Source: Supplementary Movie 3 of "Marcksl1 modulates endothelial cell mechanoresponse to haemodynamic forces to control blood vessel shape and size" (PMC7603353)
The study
The authors raise or remove Marcksl1 in endothelial cells, the cells that form the vessel wall, and film living zebrafish embryos to test what it does in vessel formation.

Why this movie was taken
It compares cells given extra Marcksl1a with wildtype cells in the same embryo while intersegmental vessels (ISVs) of the trunk form and open a lumen. The Tg(fli1ep:Lifeact-EGFP) embryo was filmed from 31 h post-fertilization. Green is Lifeact-EGFP, which labels actin in endothelial cells. Magenta is mKate2-CAAX, a membrane marker made from the same construct as Marcksl1a (Marcksl1a-T2A-mKate2CAAX) and present only in some cells. Wildtype endothelial cells are green only; the left ISV is the internal control. Left panel: both colours merged. Right panel: one channel in inverted grey, apparently mKate2 (not stated). Confocal imaging; clock in hours:minutes, 00:00 to 11:55, about 5 min per frame. Scale bar 10 µm.

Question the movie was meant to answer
Do the surface and shape of endothelial cells with extra Marcksl1a differ from those of wildtype cells during ISV formation, and if so, how, where and when?

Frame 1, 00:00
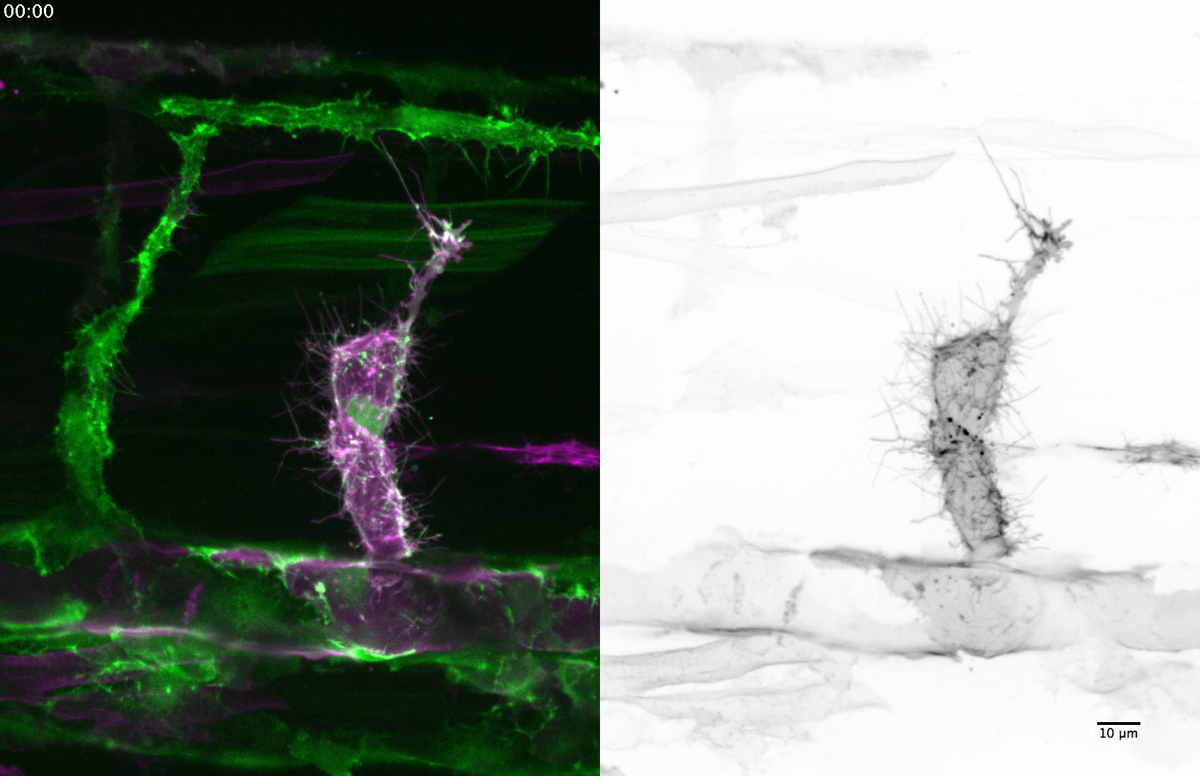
In the zebrafish trunk, intersegmental vessels sprout from the dorsal aorta, climb between the somites and join neighbours dorsally into the dorsal longitudinal anastomotic vessel (DLAV). Their endothelial cells explore with filopodia, thin protrusions of bundled actin, mostly at the tip. As a lumen opens under blood pressure, cortical actin beneath the membrane has to resist the load yet let the cell reshape. Marcks-family proteins bind both membrane phospholipids and actin, so extra Marcksl1a could alter protrusion, cortical mechanics or both.

The two vessels already differ. The wildtype ISV has reached the DLAV; it is slender dorsally, broader toward the aorta, and carries short, sparse filopodia. The Marcksl1a-expressing ISV bristles with filopodia along its whole flank, many close to 10 µm long and containing Lifeact, so they are actin-filled. Its body is broad, probably already inflated by a lumen, and a narrow stalk ends in a branched tip reaching toward the DLAV without a clear connection. The mKate2-poor patch of diffuse Lifeact midway is probably a nucleus, though a non-expressing cell is possible. Some aortic wall also carries mKate2. One frame cannot separate a Marcksl1a effect from this sprout simply being at an earlier stage.

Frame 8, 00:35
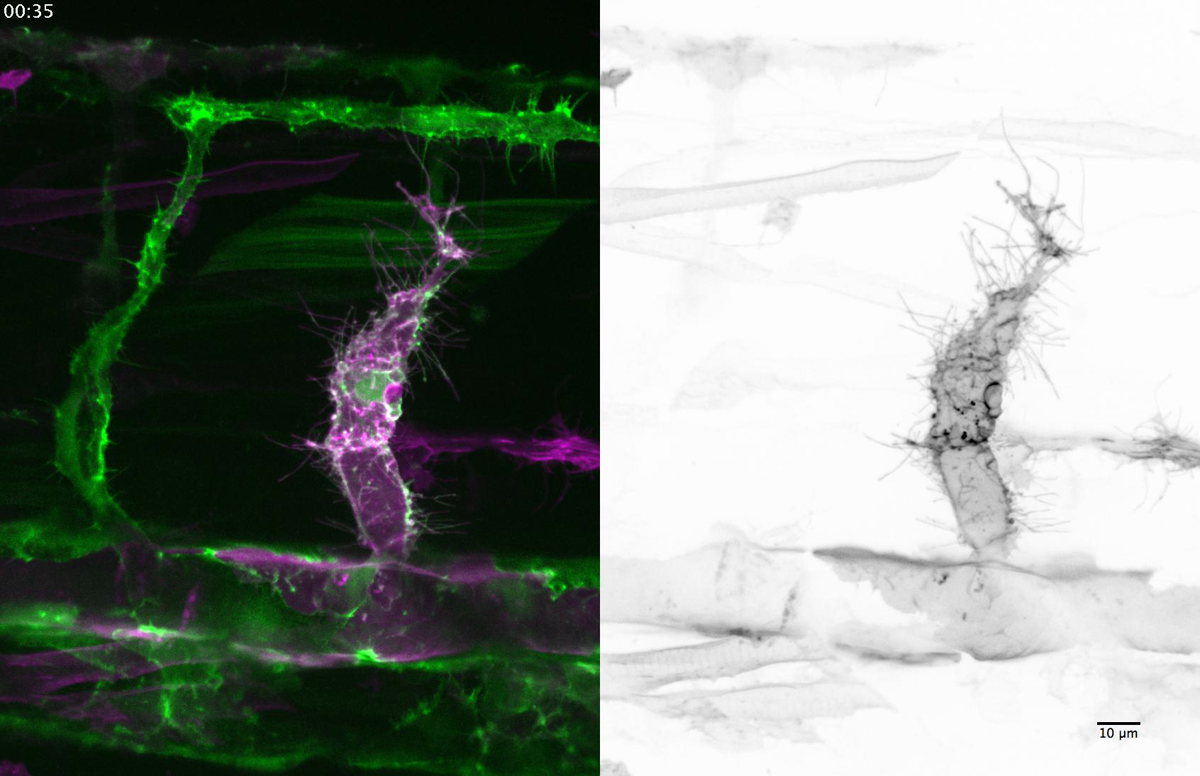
Both vessels are opening ventrally, but the Marcksl1a-expressing one also remodels its surface violently. Its ventral segment becomes smoother and evenly filled between crisp Lifeact-lined edges, as expected if a lumen is inflating there. In the wildtype ISV, a narrow Lifeact-lined gap appears in the ventral half by 00:35, probably its own lumen opening, while its outer surface stays comparatively smooth.

At the constriction above the inflated segment, mKate2 and Lifeact concentrate. Rounded, membrane-bound swellings appear there from about 00:25: a large one beside the nucleus at 00:30, then a smaller actin-rimmed one on the opposite side. This rapid turnover suggests blebs, where membrane bulges from a weakened cortex and reacquires actin, but vacuoles or lumen pockets are possible.

Dorsally, the body spreads up its stalk and the tip rebranches, still without a clear DLAV connection. Filopodia keep turning over along the flank. The mKate2-poor patch remains rounded as it shifts, supporting a nucleus.

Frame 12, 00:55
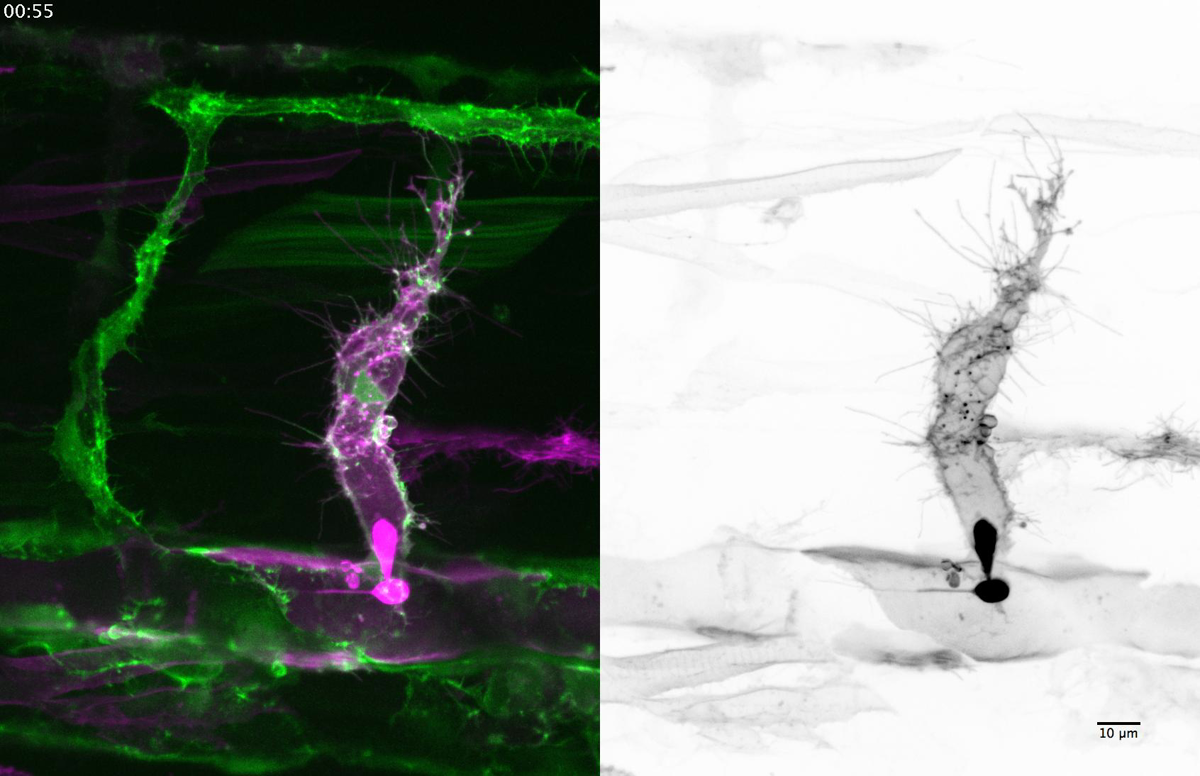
The Marcksl1a-expressing ISV now appears open to the aorta. A very bright mKate2-positive cell, probably a circulating cell or a detached one, appears within the aorta at 00:40 trailing long processes, and reaches the ISV base by 00:45. By 00:50 it has pushed a lobe between the ISV's walls, leaving a narrow neck at the mouth, as if squeezing through a tight opening. This supports the earlier inference of a ventral lumen, although a projection could superimpose them.

Blebbing at the constriction continues: actin-rimmed swellings cluster beside the nucleus at 00:40–00:45, then dwindle to a few by 00:55. Above the nucleus, the body fills and smooths by 00:45, wrinkles and narrows at 00:50, then broadens again. Unsteady pressure, perhaps altered by the lodged cell, could explain this, as could contraction.

The tip's filopodia now approach the DLAV, without a clear junction. The wildtype ISV keeps its Lifeact-lined gap and a comparatively smooth, unblebbed surface.

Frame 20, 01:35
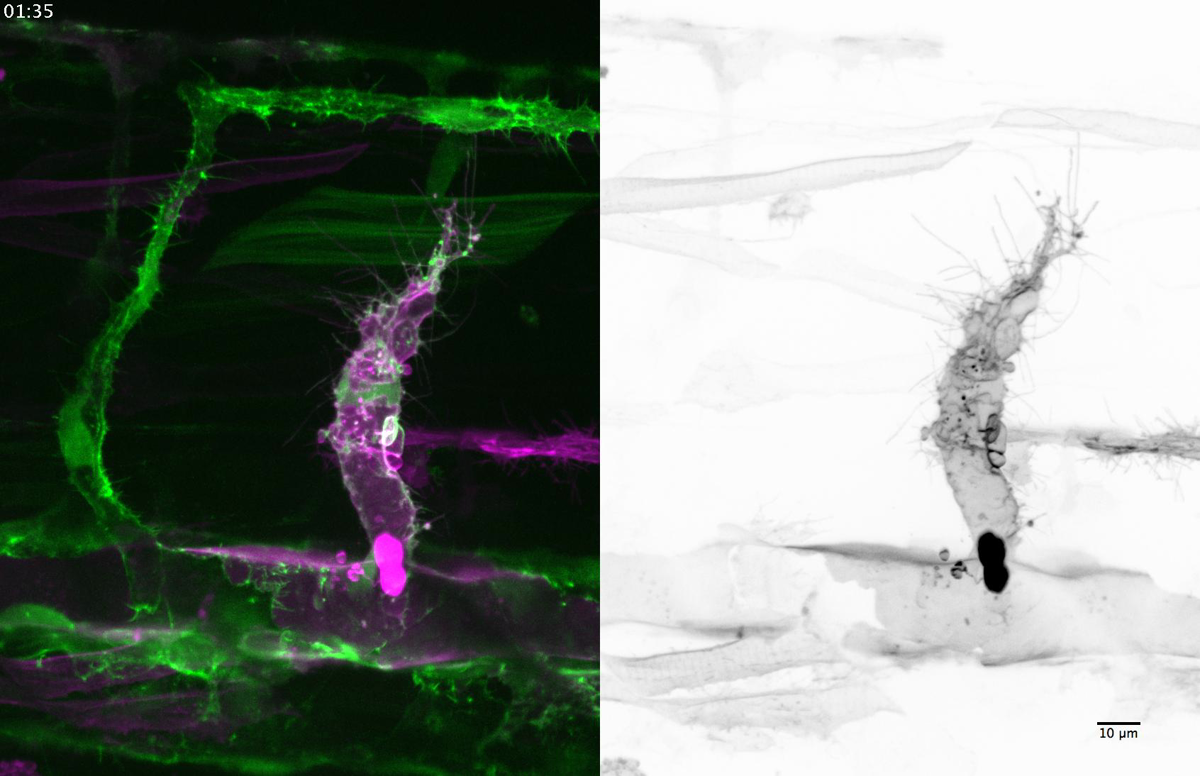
The Marcksl1a-expressing ISV keeps cycling between inflation and collapse while its tip retreats. The body above the constriction fills into smoother, rounded membrane-lined compartments by 01:10–01:15, breaks into bulges at 01:20, then crumples, with dense mKate2 puncta by 01:35. Such swings suggest pressure acting on a cortex that cannot hold a stable shape, although contraction could contribute. The mKate2-poor patch shifts sideways, then spans the vessel like a band, probably a nucleus squeezed by neighbouring compartments.

At the constriction, blebs form a chain by 01:15; at 01:35 elongated rings carry intense Lifeact, consistent with actin reassembling beneath bulged membrane.

The lodged cell draws in its long processes and compacts to plug the ISV mouth from 01:10, perhaps restricting inflow.

Dorsally, the tip withdraws by roughly 10 µm, leaving thin strands toward the DLAV, possibly retraction fibres. A broad, blurred wildtype vessel becomes conspicuous below the DLAV; it lies out of focus, so it is probably the deeper ISV of the other body side rather than a process reaching for this tip. The near wildtype ISV stays slender and unblebbed, its paired Lifeact lines persisting.

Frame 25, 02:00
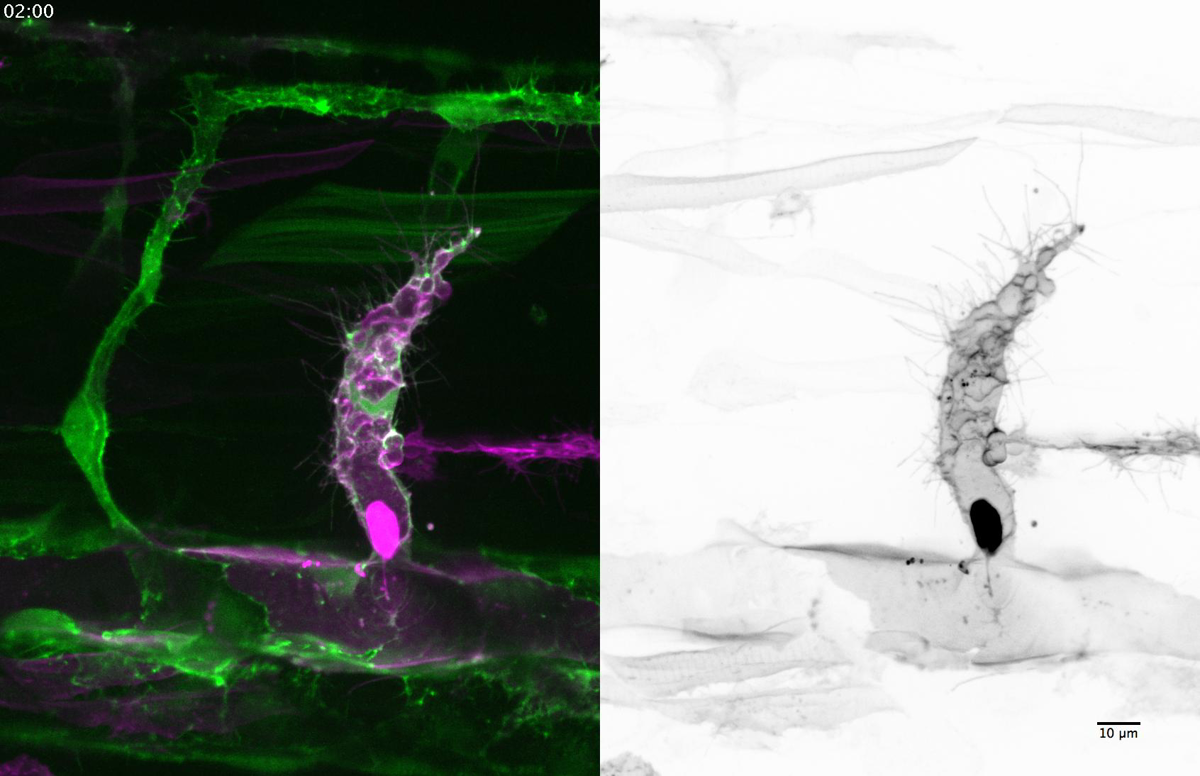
The Marcksl1a-expressing ISV still cannot hold an even tube. Smooth, elongated membrane compartments fill above the constriction at 01:45 and again more dorsally at 01:55, but by 02:00 the body is packed with rounded bulges from the constriction almost to the tip. Bulging has spread into the stalk, where a rounded swelling appears at 01:50 and others follow. Lifeact stays intense around the older bleb chain until about 01:55, then weakens as the rings rearrange, consistent with a cortex that repeatedly fails and reassembles. The putative nucleus becomes wedge-shaped, then angular, apparently indented by these compartments.

The lodged cell moves up at 01:40, slips back, then lies wholly inside the ISV by 02:00, trailing a thin process into the aorta, which strengthens the case for an open mouth. Meanwhile the branched tip thins and retracts slightly.

In the wildtype ISV, a dark gap below the nucleus shrinks from 01:40 to 01:50 as one cell body fills with Lifeact-EGFP signal and rounds up. The cell is probably entering mitosis; in dividing ISV cells a lumen is known to be squeezed out during rounding (PMC4610218), so this need not be a failing lumen. No bleb is visible on it.

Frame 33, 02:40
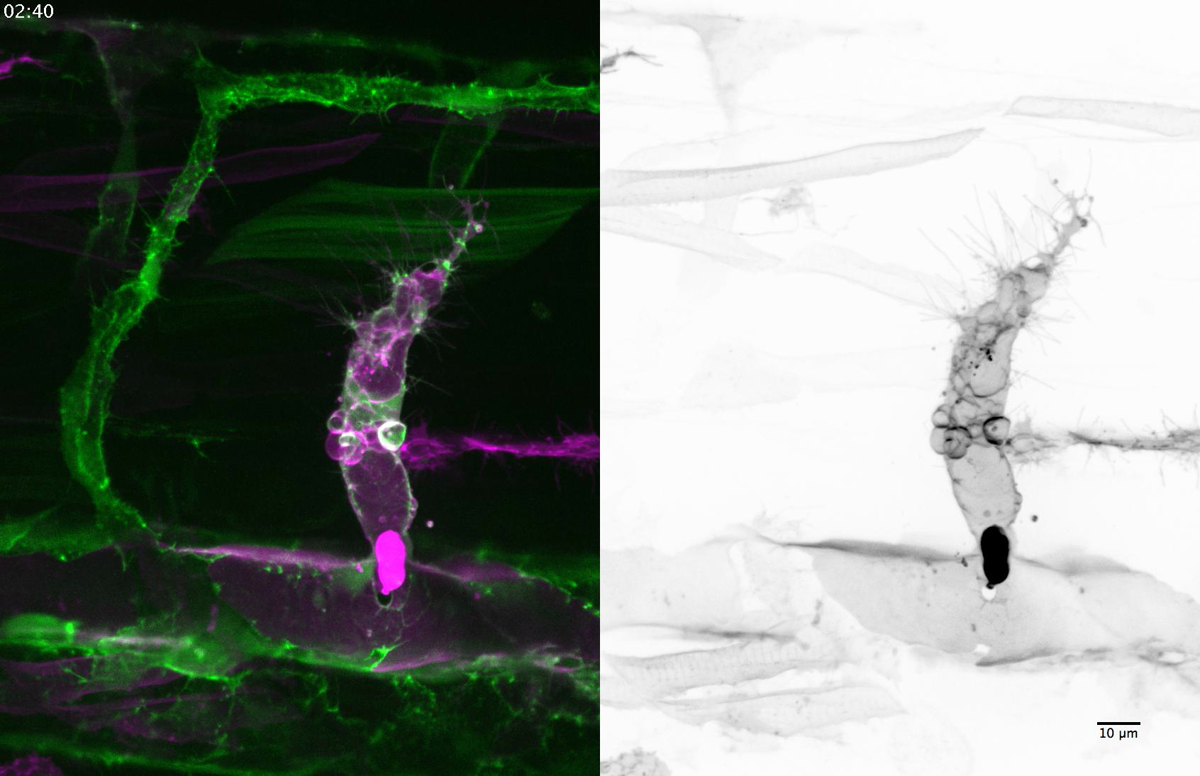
The wildtype ISV divides a cell without losing a smooth outline. Its rounded body at 02:00 carries a furrow and two stacked bodies by 02:05, a Lifeact-bright line separates the daughters by 02:10–02:15, probably their new junction, and both flatten. Paired Lifeact lines then extend along much of the vessel as it broadens, consistent with a widening lumen, although junctions between paired cells could give similar lines.

The Marcksl1a-expressing ISV stays inflated ventrally but keeps blebbing at the constriction. A large mKate2-lined, Lifeact-poor bulge beside the nucleus at 02:05 is gone by 02:15. Another cluster emerges on the opposite flank by 02:20 and partly gains Lifeact by 02:35, the order expected if membrane detaches and cortex reforms. One intensely Lifeact-coated ring persists to 02:40, so some bulges are stabilised rather than retracted.

The lodged cell slips back partly into the aorta. A round mKate2-free spot beneath it from 02:15 may be a gap in the aortic endothelium. The ISV tip rebranches slightly toward the DLAV, still without clear contact.

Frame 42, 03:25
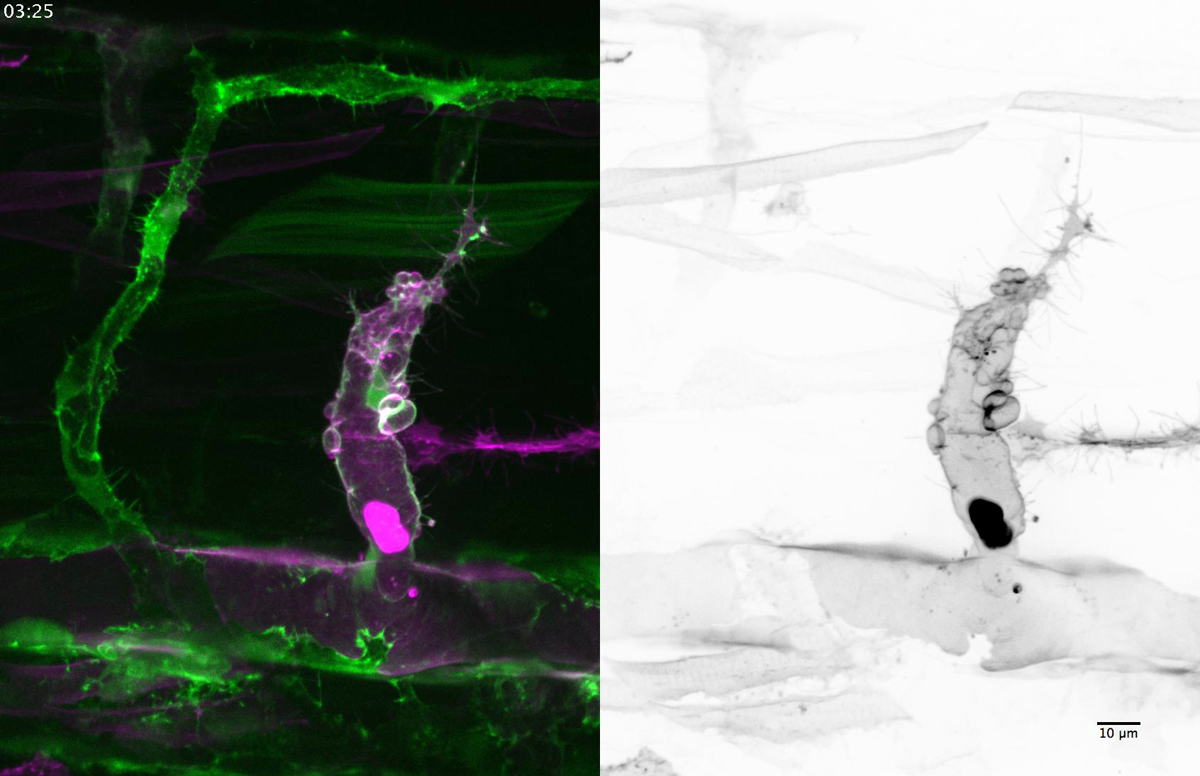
The Marcksl1a-expressing ISV gains a longer inflated segment as its constriction opens. Blebs ring this site until 03:00. By 03:10 the walls have spread, and by 03:25 a smooth, wide compartment runs past it with only a thin transverse line left, probably an overlapping membrane or cell border. The vessel is widening, not yet stabilising: beside the nucleus, small bulges give way to large, folded ones that gain a thick Lifeact coat by 03:20, and new blebs cluster where the body meets the stalk. The flank carries fewer long filopodia, while one thin process now extends toward the DLAV.

The lodged cell moves fully into the ISV, drawing out a tether that still holds its bead at 03:00; the bead is free by 03:05 and stays near the aorta. The mKate2-free spot in the aortic wall is edged by Lifeact at 02:55–03:05, shrinks and is gone by 03:25, as if an endothelial gap sealed with actin at its rim.

The wildtype ISV remains unblebbed. Its Lifeact lines now form loops ventrally, the outline expected of cell junctions, so they cannot by themselves define the lumen.

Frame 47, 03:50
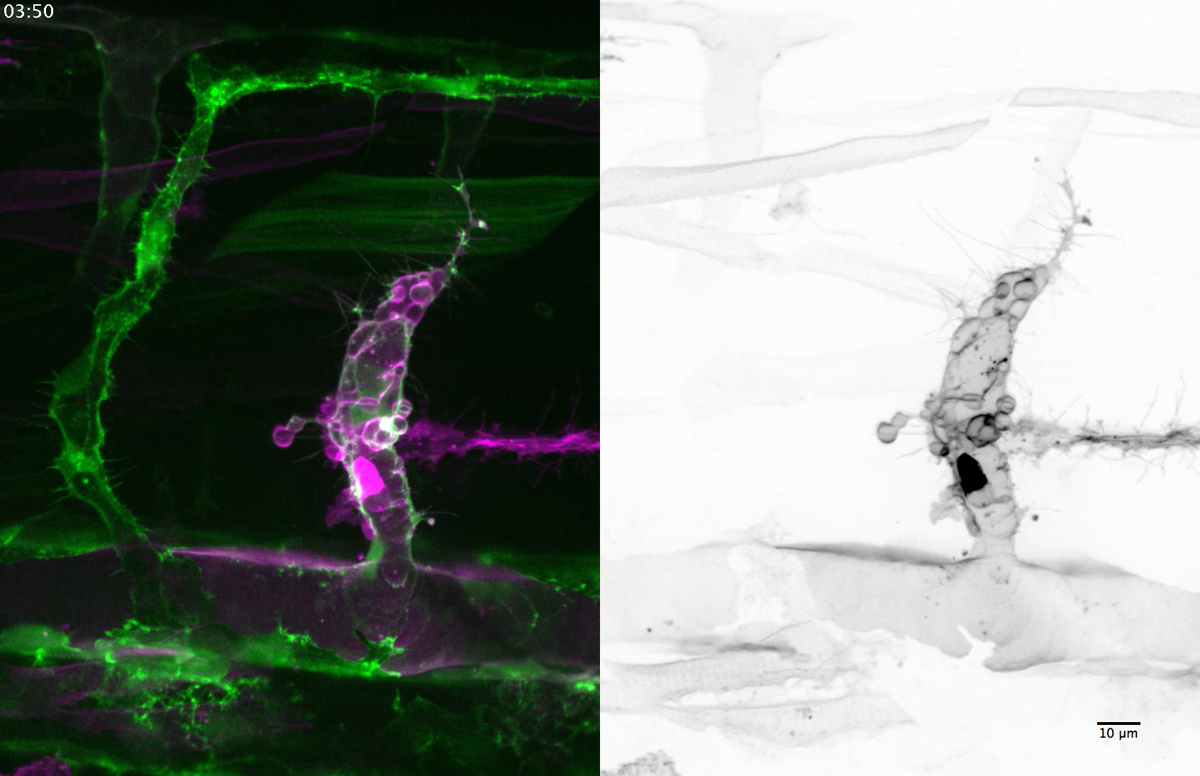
The Marcksl1a-expressing ISV loses the even tube it had just gained, so the opening of its constriction was only temporary. Blebs return to both flanks there by 03:35, many with Lifeact rims, and angular membrane folds cross the vessel by 03:40. The inflated segment below narrows and wrinkles by 03:50, while the body above fills into larger, smoother chambers and rounded swellings pack its junction with the stalk. Pressure or fluid may be shifting dorsally, though local contraction could do the same.

One bulge grows outward from 03:45 into a Lifeact-poor bulb on a thin neck, about 10 µm from the wall by 03:50, suggesting membrane escaping its cortex rather than a filopodium.

The lodged cell drops toward the aorta at 03:30, oscillates at the mouth, then moves up beside the wall. An mKate2-positive sheet appears outside that wall at 03:50, possibly an endothelial bulge or part of this cell crossing it.

The tip thins into a strand. The wildtype ISV keeps its Lifeact lines and remains unblebbed.

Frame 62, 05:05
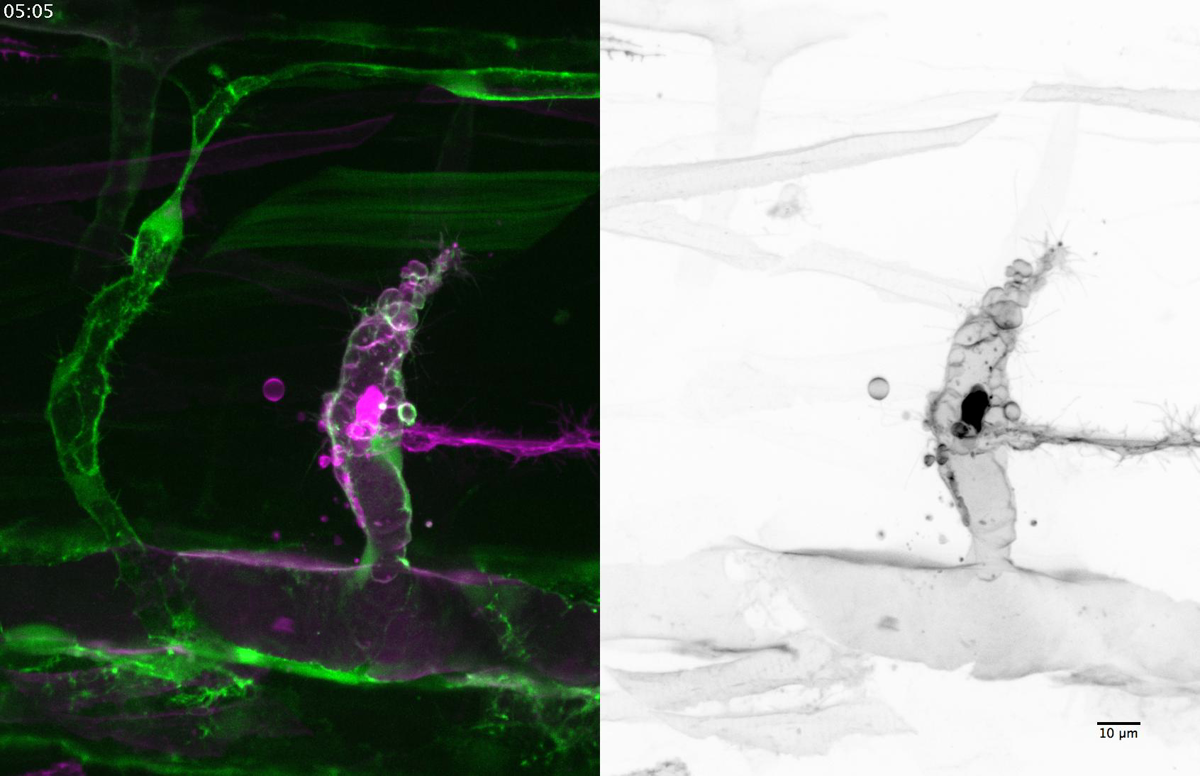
The Marcksl1a-expressing ISV is now shedding membrane. The bulb's neck stretches into a thin tether by 04:00 and is no longer visible by 04:30, leaving a Lifeact-poor sphere that persists beside the vessel. This supports membrane escaping its cortex and severing rather than retracting. The mKate2-positive sheet outside the wall also breaks down to small spheres, probably more shed membrane.

The body fills smoothly into the stalk at 04:00 and again by 04:30, but each time crumples back into bulges. Beyond the tip, swellings appear at 04:30–04:40 and vanish by 04:50. The strand toward the DLAV is lost, leaving a blebbed end with short filopodia about 15 µm farther ventral.

Between 04:40 and 04:50 the lodged cell passes up through the constriction, suggesting it is passable, and the segment below stays smoothly inflated.

The wildtype ISV remains unblebbed, with extended Lifeact loops ventrally. By 05:05 its dorsal stretch abruptly thins above a Lifeact-bright cell body while part of the DLAV widens, probably normal cell rearrangement.

